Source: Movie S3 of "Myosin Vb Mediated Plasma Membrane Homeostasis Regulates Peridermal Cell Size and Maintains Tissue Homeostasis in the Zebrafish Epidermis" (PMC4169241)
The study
The authors study the motor protein Myosin Vb in the epidermis of zebrafish embryos, a two-layered tissue at this stage with an outer layer called the periderm. They compare wild-type embryos with embryos lacking Myosin Vb function (goosepimples mutants or morpholino knockdown), looking at plasma membrane, membrane traffic and cell size.

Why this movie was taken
It is the wild-type half of a pair; a separate movie shows myosin Vb morphants over the same period. Single panel. The embryo carries the transgene cldnB:lynEGFP, which puts membrane-tethered EGFP (green) in peridermal cells and labels the plasma membrane and other membranes in the cell. The living embryo was anaesthetised, embedded in agarose and filmed on a confocal microscope (63x water objective), one frame every 6 min, from 18 hours post fertilisation for 7 h (70 frames). The body region filmed, and whether a frame is one optical section or a projection, are not stated. No scale bar or clock is seen in the first and last frames.

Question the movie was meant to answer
What does the labelled membrane of wild-type peridermal cells look like, at the cell borders and inside the cells, and does it change over these hours?

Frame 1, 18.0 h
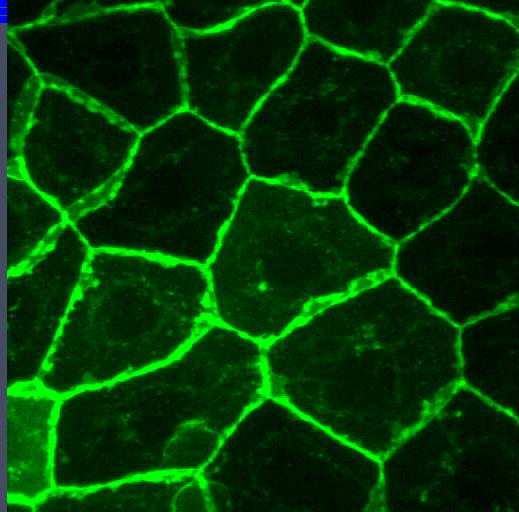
The periderm is the outer layer of the embryo's two-layered epidermis, a sheet of flat polygonal cells that seals the body surface. Each cell keeps its plasma membrane in balance: endocytosis takes membrane in, while secretion and recycling put it back. In other cells, Myosin Vb binds Rab11-positive recycling vesicles and moves or tethers them along actin near the surface, so its loss might strand membrane inside the cell and shrink the surface. This wild-type embryo sets the baseline for that comparison.

Lyn-tethered EGFP sits in the cytoplasmic leaflet and follows membrane wherever it goes. At 18 h most of the visible label lies at cell borders, which meet mainly at three-way junctions in a continuous sheet. Some borders are thin lines, while others form broad, ragged or doubled bands, probably where lateral membranes slant, overlap or fold. The cell interiors are mostly dark, with fine puncta and a few small clusters that are probably endosomes or Golgi; the lyn tag alone cannot tell which. In the close-up, a faint ring around a darker centre probably marks membranes around the nucleus. Rounded outlines near the lower borders remain unidentified; they could be large internal compartments or underlying cells.

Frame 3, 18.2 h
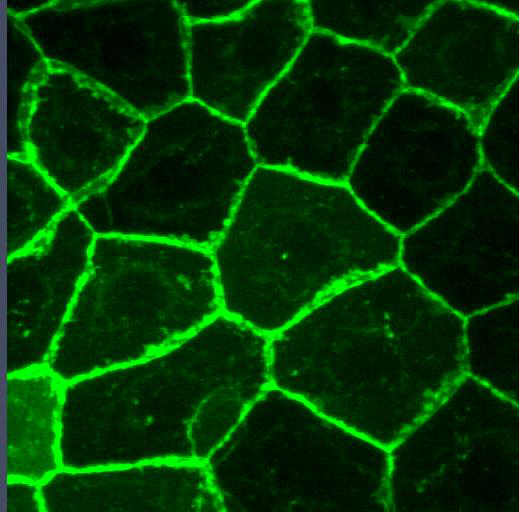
The periderm cells keep their neighbours and three-way junctions while reshaping membrane along individual borders within 12 minutes. The central cell's upper border loses its irregular flaps and becomes more compact, while the lower border of the cell in the close-up gains a fringed thickening. Because borders change in opposite directions at once, a uniform focus shift is an unlikely cause. Probably these are small actin-supported folds or overlaps extending and withdrawing, so a fixed slant of the lateral membrane cannot be the whole explanation.

Inside, the central cell's bright cluster is reduced to one small spot, and an elongated cluster appears beside the faint perinuclear ring in the close-up cell. Endosomes moving, fusing or leaving the focal plane could each do this; 6-min sampling cannot track individual vesicles.

The rounded outline in the lower cell becomes a taller arc ending at the border, and the one below it is no longer visible. Such rapid change fits a mobile membrane edge, perhaps a fold or an underlying cell, better than a stable compartment.

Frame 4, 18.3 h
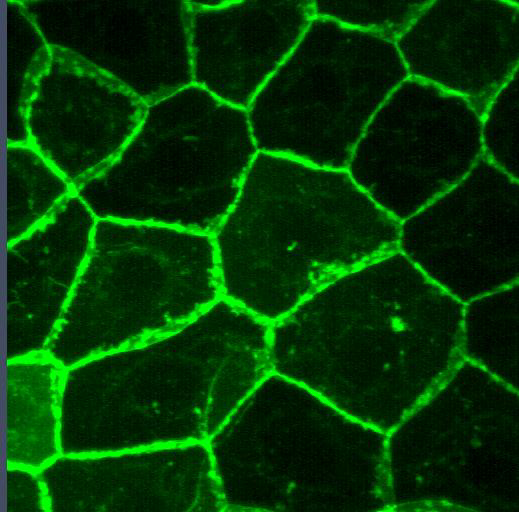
The periderm cells keep remodelling border membrane within 6 minutes, and the activity stays concentrated at particular borders. The central cell's lower border, already thick, now carries a ragged, lace-like patch reaching into that cell, and the close-up cell's lower border opens into a frayed band with a small projection. Most thin borders stay thin and every junction is kept, so this is probably local folding or overlap of lateral membrane, not neighbour exchange. The whole sheet shifts together, which could be drift or growth of the embryo.

Inside, the cell below the central one gains a compact bright body where small puncta lay before, perhaps clustered or fused endosomes. The close-up cell loses its elongated cluster and shows fine strands over the nuclear region. Wild-type cells therefore can hold sizeable internal membrane bodies, at least briefly.

The arc in the lower cell has opened into a longer, fainter curve, which further favours a moving membrane edge, perhaps one underlying the cell.

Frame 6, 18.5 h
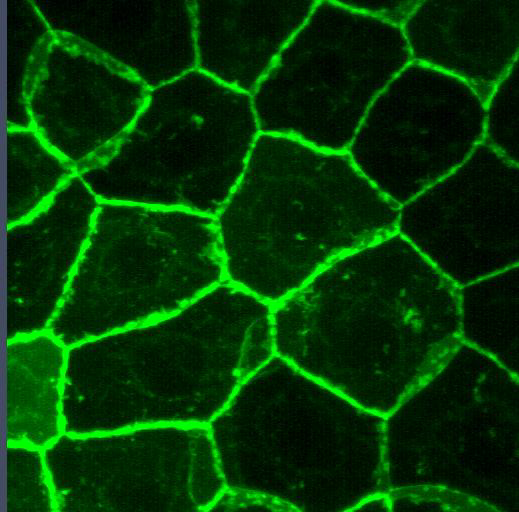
The periderm cells are folding and withdrawing border membrane on a timescale of minutes. The lace-like patch inside the central cell collapses into its lower border by 18.4 h, and the frayed border between the two left-hand cells compacts, while the border between the upper of these cells and the central cell now frays. With every junction kept, this fits short-lived folds, probably actin-driven, better than net membrane gain or loss.

In the cell below the central one, the compact internal body becomes angular and then a loose group of pieces. Clustered endosomes dispersing would explain this, so wild-type cells need not retain such bodies.

The arc in the lower cell narrows to a loop against that cell's right-hand edge, its lower end sliding along the border. By 18.5 h a fringe and a faint haze appear just across the short border there, inside the cell below the central one. Loss on one side with gain on the other, across an intact border, suggests something starting to pass beneath the sheet, probably an underlying cell, though a flap reaching over from the neighbour remains possible.

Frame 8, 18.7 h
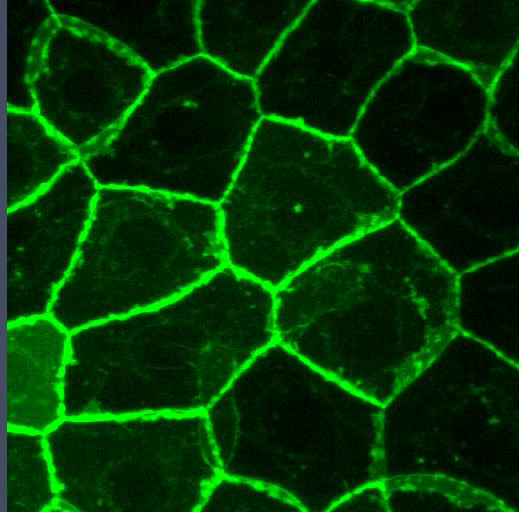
Two membrane-bounded bodies, probably underlying cells, are crossing beneath intact periderm borders. In the cell below the central one, the compact fringe spreads within 12 minutes into a faint, filled veil with a curved edge, while the narrow loop on the other side of the short border empties and is gone by 18.7 h. The veil is therefore probably the same body that lay in the lower cell, now passed under the border, and not a fold of the periderm itself.

One junction further down, a similar curve first lay on one side of a border, then flanked both sides, and now bulges mainly into the opposite neighbour. This is probably another such body, though opposing flaps could look similar in a single frame.

The periderm cells meanwhile keep every junction and go on reshaping border membrane: the band along the lower-right border of the cell below the central one broadens, and the central cell extends a lacy patch from the right end of its lower border.

Inside, the cell below the central one still holds its bright cluster, but strung out as a row of puncta. This fits endosomes redistributing, perhaps along the cytoskeleton.

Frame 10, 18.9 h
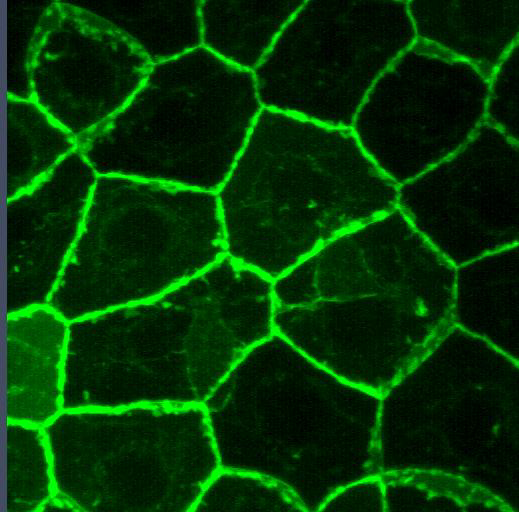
A membrane-bounded body, probably a motile cell, appears to be passing beneath the periderm while the sheet above keeps its neighbours. The curve that bulged past the lower junction shrinks back toward it, as a faint, lens-shaped area grows inside the lower cell on the other side of the border and nearly spans it by 18.9 h. One outline shifting across an intact border, with faint label filling it, favours an underlying cell over a border-anchored flap; its identity is unknown.

In the cell below the central one, the body that came under the short border moves further in. Its filled area now lies away from that border, and thin strands meeting at a point run back to it, like the trailing edge and tail of a crawling cell.

That cell's row of puncta gathers into a compact body by 18.8 h and stays compact, so wild-type endosomes, if that is what these are, probably cluster and disperse repeatedly. Meanwhile the close-up cell draws its lacy right-hand patch into a small knob, continuing the rapid border remodelling.

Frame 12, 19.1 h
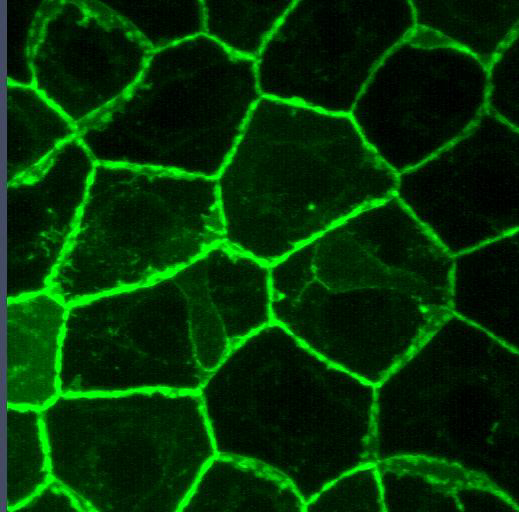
A motile cell probably continues to migrate beneath the periderm, while the cells above keep every junction. The lens-shaped body narrows to a diamond and then elongates. Its lower end withdraws from the junction it had passed and becomes rounded, while its upper end reaches the opposite border, like a rear retracting behind an advancing front. The outline may be the crawler's own labelled membrane or periderm basal membrane pushed up around it.

In the cell below the central one, the second body moves on toward that cell's far side. Its strands now enclose a faintly filled area with a pointed corner on the side it is leaving and a tapering extension ahead, so it too has a front and a rear.

The close-up cell's borders grow fine, branched fringes at both lower corners, and its left neighbour shows similar threads. Finger-like, probably actin-based protrusions fit these better than broad folds. The compact internal body of the cell below the central one shrinks to a spot near a border junction, consistent with endosome movement or dispersal.

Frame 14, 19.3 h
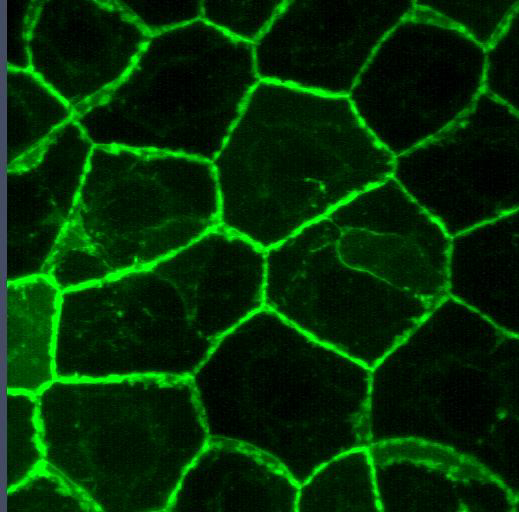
The body under the lower cell probably crawls on beneath the border with the close-up cell, while every periderm junction stays in place. Its rear leaves the lower border and tapers by 19.2 h, as a faint area first appears across the upper border; by 19.3 h only a curved trailing line remains behind, and an arc marks the front inside the close-up cell. This second crossing of an intact border strengthens the case for an underlying motile cell.

The second body, under the cell below the central one, behaves similarly. Its pointed corner becomes a smooth, rounded end, while thin threads and puncta remain on the side it vacated, perhaps retraction fibres.

The close-up cell withdraws its right-hand fringe. Its left-hand threads persist at 19.2 h, then give way within 6 minutes to a triangular web straddling the border, perhaps merged protrusions or another underlying cell. In the central cell, the bright spot becomes a short hooked strand, consistent with an endosome elongating into a tubule.

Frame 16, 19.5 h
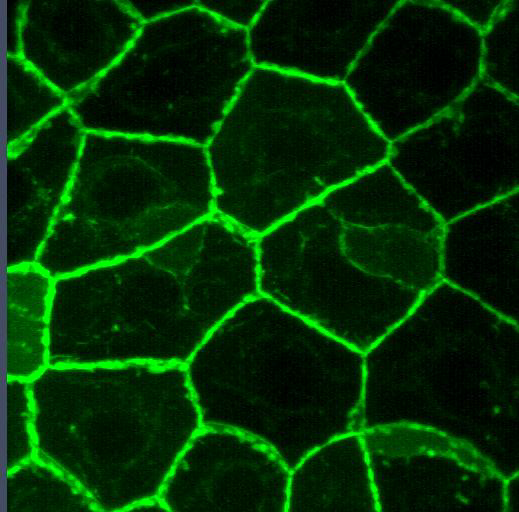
The underlying body is drawing its rear in beneath the border between the lower cell and the close-up cell, while every periderm junction holds. In the lower cell, the lone trailing line becomes two concave edges by 19.5 h, bounding a faint triangle that tapers to a thin tail ending in a spot. With the domed front still in the close-up cell, this fits a crawling cell drawn out at its rear by adhesion. My 19.3 h statement that only a line remained behind was premature: the body still straddles the border.

The second body largely holds its position, although its rounded end becomes more irregular and fewer threads remain beside it, so movement under the sheet is uneven.

The close-up cell's triangular web collapses into its left border by 19.5 h, leaving a small spot. No outline emerges nearby, which favours short-lived protrusions over a third crawler. In the central cell, the hooked strand shortens to a spur at the lower border, consistent with endosomal membrane reaching the surface, though fusion cannot be seen.

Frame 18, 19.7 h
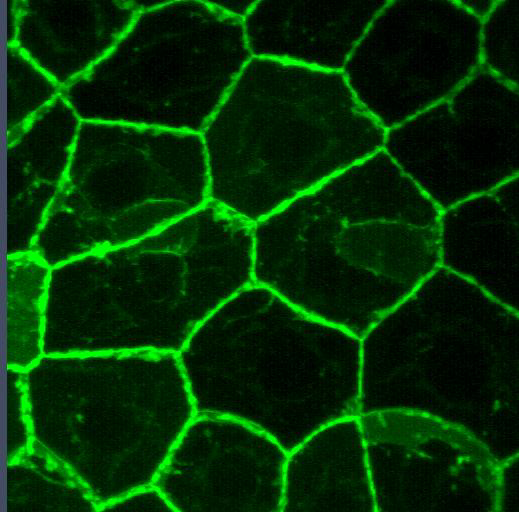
The underlying body probably stalls beneath the border between the lower cell and the close-up cell of earlier notes, pulling in its rear without pushing its front clearly forward. By 19.6 h its tapered rear has lost one concave side, and by 19.7 h it is blunt and almost flat, leaving the former tail as a thin, beaded thread, perhaps a retraction fibre still attached. Across the border the front keeps its place but sharpens into an arc, so the body is more compact, and the steady advance I implied earlier looks more like stop-and-go movement.

The second body also stays put. Its rounded end loses outline and puncta persist beside it.

The periderm cells keep every junction but concentrate membrane locally: within 6 minutes a spiky knot forms on the border beside the first body, and the short border between the lower and central cells frays into fine fingers, probably actin-based. The central cell's spur is gone and that border is smooth, compatible with absorption into the surface, though fusion remains unseen.

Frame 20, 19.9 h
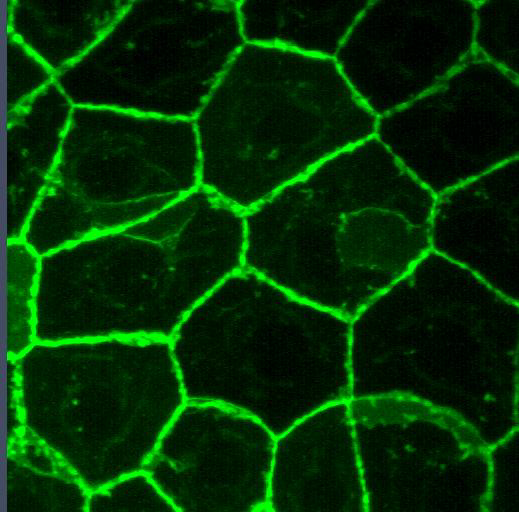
The first underlying body probably changes shape by drawing in its rear and spreading along the periderm border above it, without advancing further across. Within 6 minutes its blunt rear is pulled back to a point between two concave sides. Its domed front in the close-up cell of earlier notes flattens into a long, shallow edge reaching further along the border. The former tail thread thins to isolated spots by 19.9 h, as if a retraction fibre had broken up or detached. Such reshaping suits a crawling cell that is turning, so calling it stalled was too simple.

The second body pulls away from the right-hand border of the cell above it and rounds up, with its upper edge now arched; probably it has released adhesion there.

The periderm keeps all its junctions. The spiky knot spreads into a smoother thickening along its border, and the central cell shows two compact internal puncta, possibly endosomes. Local membrane accumulations thus remain short-lived in wild type.

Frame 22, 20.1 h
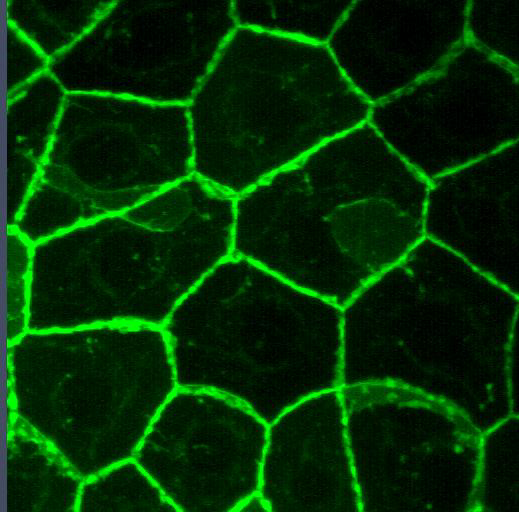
The first underlying body probably lets go at its rear while stretching a long front beneath the close-up cell of earlier notes, which supports my suggestion that it was turning. Its pointed rear in the lower cell is still drawn out at 20.0 h, though losing definition, then becomes a smooth, convex lobe by 20.1 h, as expected if an adhesion releases and tension relaxes. On the other side of the border, the shallow edge becomes a filled strip running to that cell's left border, with faint strands just beyond. Contractility and protrusion would explain this, but neither is labelled.

The second body slants to a narrow corner at 20.0 h, then becomes compact again by 20.1 h, so it reshapes with little net travel.

The periderm keeps its junctions. The central cell's paired puncta fade, and a ragged fringe in a cell near the lower edge withdraws, whereas the thick border below the lower cell persists, so not every membrane accumulation is short-lived.

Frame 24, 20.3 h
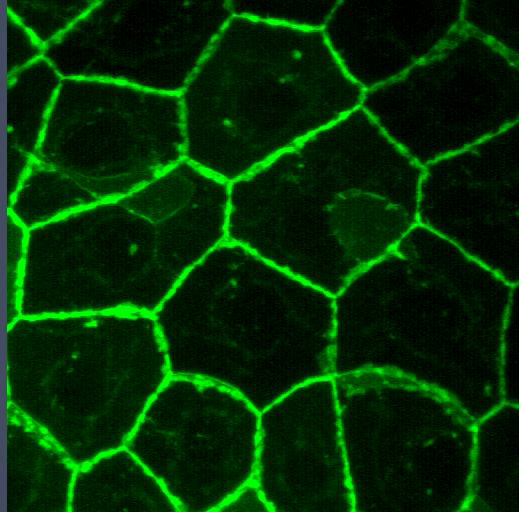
The first underlying body again looks tethered in the lower cell. Its lobe stays smooth at 20.2 h, then draws to a corner by 20.3 h, with a faint thread running on from the tip. Renewed adhesion and tension would explain this, so the release I inferred at 20.1 h was at best temporary. Beneath the cell above, its filled strip fades and narrows to thin lines, which looks like thinning or partial withdrawal rather than further advance. The second body stays in place with a broken outline.

Inside several periderm cells, scattered puncta give way to fewer, brighter bodies. In the lower cell they become one compact body, and in the cell below it a loose cluster becomes a bar near the border. Endosomes probably cluster or fuse, although a small focus change could contribute to such simultaneous brightening.

Every junction holds. The doubled short border between the lower and central cells closes into a single band, while a spur thickens on the border beside the second body.

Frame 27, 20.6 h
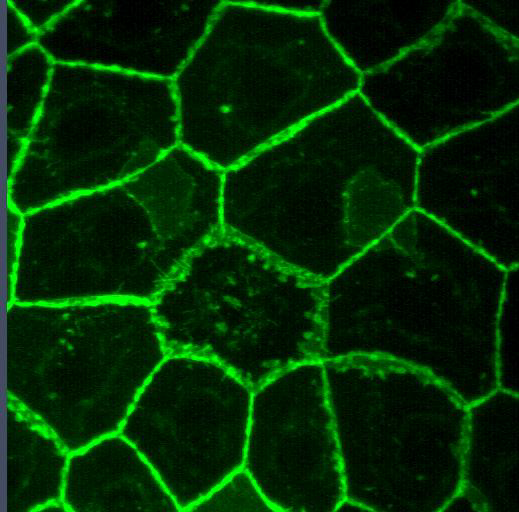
One periderm cell, wedged between the lower cell and the one above the second body, is probably entering mitosis. Through 20.4 h its borders stay mostly compact and a faint perinuclear ring persists. By 20.5 h the ring is unclear, puncta and short strands scatter across its interior, and some borders fray; by 20.6 h its whole perimeter is fringed, with fine parallel threads along the lower cell's border. Mitotic cells elsewhere disperse endosomes and Golgi, dismantle the nuclear envelope and retract their edges, leaving folds or fibres. Stress or early extrusion remains possible, as no chromosomes are labelled. A focus shift would not spare most neighbouring borders.

The first underlying body reverses: its strip beneath the close-up cell of earlier notes withdraws to a small dome while its lobe extends down under the lower cell.

The second body now extends a small triangle beyond its lower-right border, so the spur I assigned to that border was probably this body starting to cross. All junctions hold.

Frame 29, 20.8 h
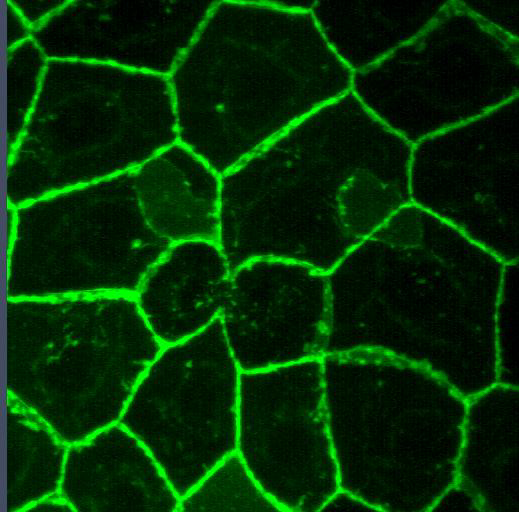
The fringed periderm cell is dividing, which confirms mitosis and rules out the stress or extrusion I left open. At 20.7 h it is still undivided, with its interior bodies dispersed into finer puncta. Within the next 6 minutes its cortex pinches in from opposite sides, presumably by an actomyosin ring, leaving two rounded halves joined by a narrow gap. Neighbours follow the furrow inward as wedges without losing their junctions, so adhesion probably holds and the sheet stays sealed.

As the furrow forms, most of the fringe gives way to smooth, compact borders, though the right daughter's far side stays broad. The folds may have stored membrane for the new surface. Puncta gather at the gap; in other cells, recycling endosomes supply the furrow, but their identity is untested here.

The first underlying body withdraws its dome and now lies wholly under the lower cell, reaching the dividing cell's edge. The second body's triangle fills out across the border, supporting a crossing.

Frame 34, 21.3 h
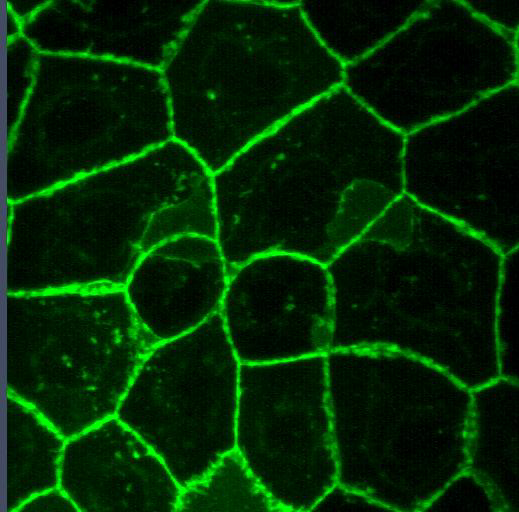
The dividing periderm cell has sealed its furrow. By 20.9 h the gap is closed, and a short, compact border now joins two rounded daughters still wedged by neighbours. Puncta at the closing gap thin out by 21.1 h, and the right daughter gathers a few brighter bodies by 21.3 h. This fits delivery of membrane to the furrow followed by reassembly of endosomes or Golgi, though neither is shown directly.

The first underlying body then moves beneath the left daughter. Its rear leaves the upper border by 21.0 h as faint label appears inside that daughter; a distinct front forms by 21.2 h. Beads collect just behind its narrowed rear, near the lower cell's upper-right corner; they could be retraction fibres breaking up or internal membrane of the lower cell gathering there. This further crossing of an intact border strengthens the motile-cell reading. The second body still straddles its border.

By 21.3 h a brighter cell at the lower edge becomes fringed along its visible perimeter, as the divider did before cytokinesis, so it may be entering mitosis. The lower-left cell's border beside the left daughter also frays, with brighter puncta inside.

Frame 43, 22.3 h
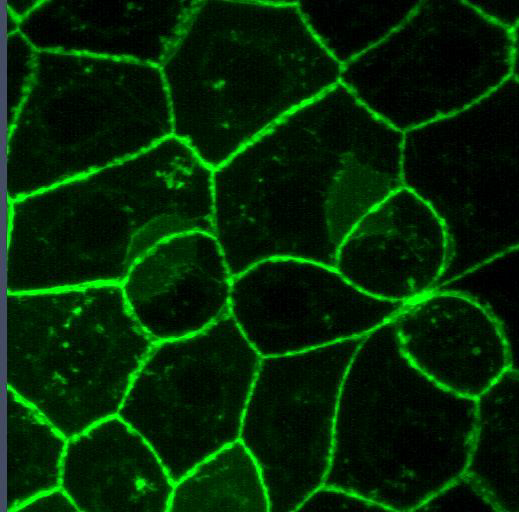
A second periderm cell, across the lower-right border of the cell below the central one, divides in the same sequence as the first. By 21.7 h fine puncta and strands spread through it; by 21.9 h its whole perimeter is fringed, and at 22.0 h the fringe is coarser. Within 6 to 12 minutes a furrow cuts through, presumably actomyosin-driven, and the borders turn smooth and compact. The repetition suggests that surface membrane is folded at mitotic entry, then spread over the daughters. By 22.3 h a bright knot marks the furrow, with neighbours drawn in as wedges; the first division's right daughter is pulled from nearly round into a teardrop. The sheet stays sealed.

The second body straddles this cell's border throughout and then shifts mostly back beneath its upper neighbour, supporting an independent underlying cell. The first stays under the left daughter's upper border.

The lower-edge cell becomes smooth by 21.7 h; division there is likely but unseen. The lower-left cell's frayed border compacts without division, so local fraying alone does not signal mitosis. In the lower cell, a lacy cluster persists from 21.4 h at the corner where beads lay behind the first body. It stays there while that body sits lower down, so it is probably the lower cell's own internal membrane, lasting nearly an hour in wild type.

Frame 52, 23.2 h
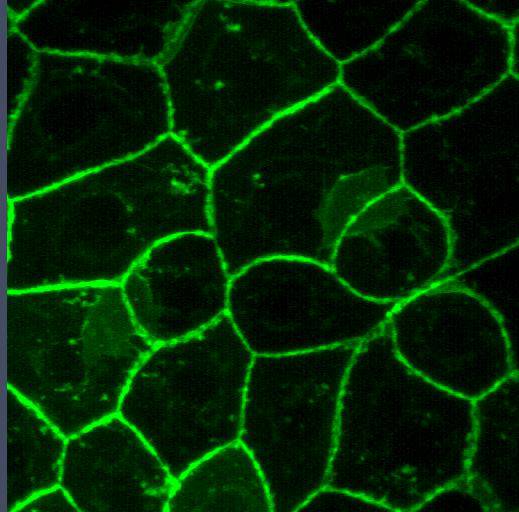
The second pair of daughters is maturing its new contact while the sheet stays sealed. The bright furrow knot persists to about 22.8 h, then thins and draws out into a short, compact border by 23.2 h. Membrane and junctional material probably spread along the interface; a persisting cytokinetic bridge, as in earlier zebrafish surface epithelium (PMC8034978), could also explain the knot. Puncta in the lower daughter thin out after 22.8 h without visibly regrouping, so the gathering seen after the first division is not uniform. The first division's left daughter and the second pair stay rounded, but the first division's right daughter keeps the teardrop shape it took when its neighbour divided. Shape recovery is therefore much slower than cytokinesis and depends on pulling by neighbours.

The first underlying body slips past a junction, crosses beneath the left daughter's outer border by 22.9 h and lies mostly under the lower-left cell by 23.2 h, its rear trailing. The second sends thin arms upward at 22.5 h, withdraws them and pushes back beneath the upper daughter: probing without net travel, consistent with a motile cell.

The lower cell's lacy cluster survives throughout, so wild-type internal accumulations can last well beyond the hour I noted.

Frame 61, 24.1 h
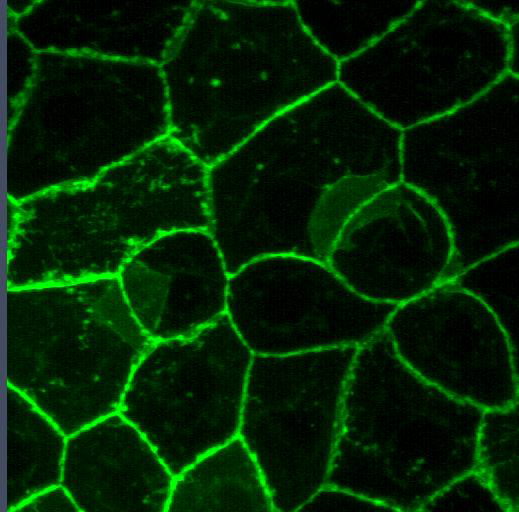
The lower cell is probably entering mitosis, which would be the third such entry seen through to this stage. Its border beside the lacy cluster frays first, by 23.5 h, while its perinuclear ring is still faintly visible. The cluster loosens from 23.7 h, and by 24.1 h it is scattered into fine puncta and strands, the ring is gone and nearly the whole perimeter is fringed. This matches the two earlier dividers and fits endosome or Golgi dispersal with nuclear envelope breakdown, although no furrow has formed. So the long-lived accumulation is not permanent: it lasted about 2.5 h and was probably dismantled by the cell cycle. A cell only partly in view, beyond the second division's lower daughter, also frays along its borders by 24.1 h.

The first underlying body reverses, moving mostly back beneath the left daughter by 23.6 h. Its leading edge curves around a dark disc, probably that daughter's nucleus pressing down and obstructing it, then straightens by 24.1 h as part of the body spreads back under the lower-left cell. The second body probes while staying astride its border. The left daughter and the second pair stay mostly rounded, while the right daughter remains a teardrop. The sheet stays sealed.

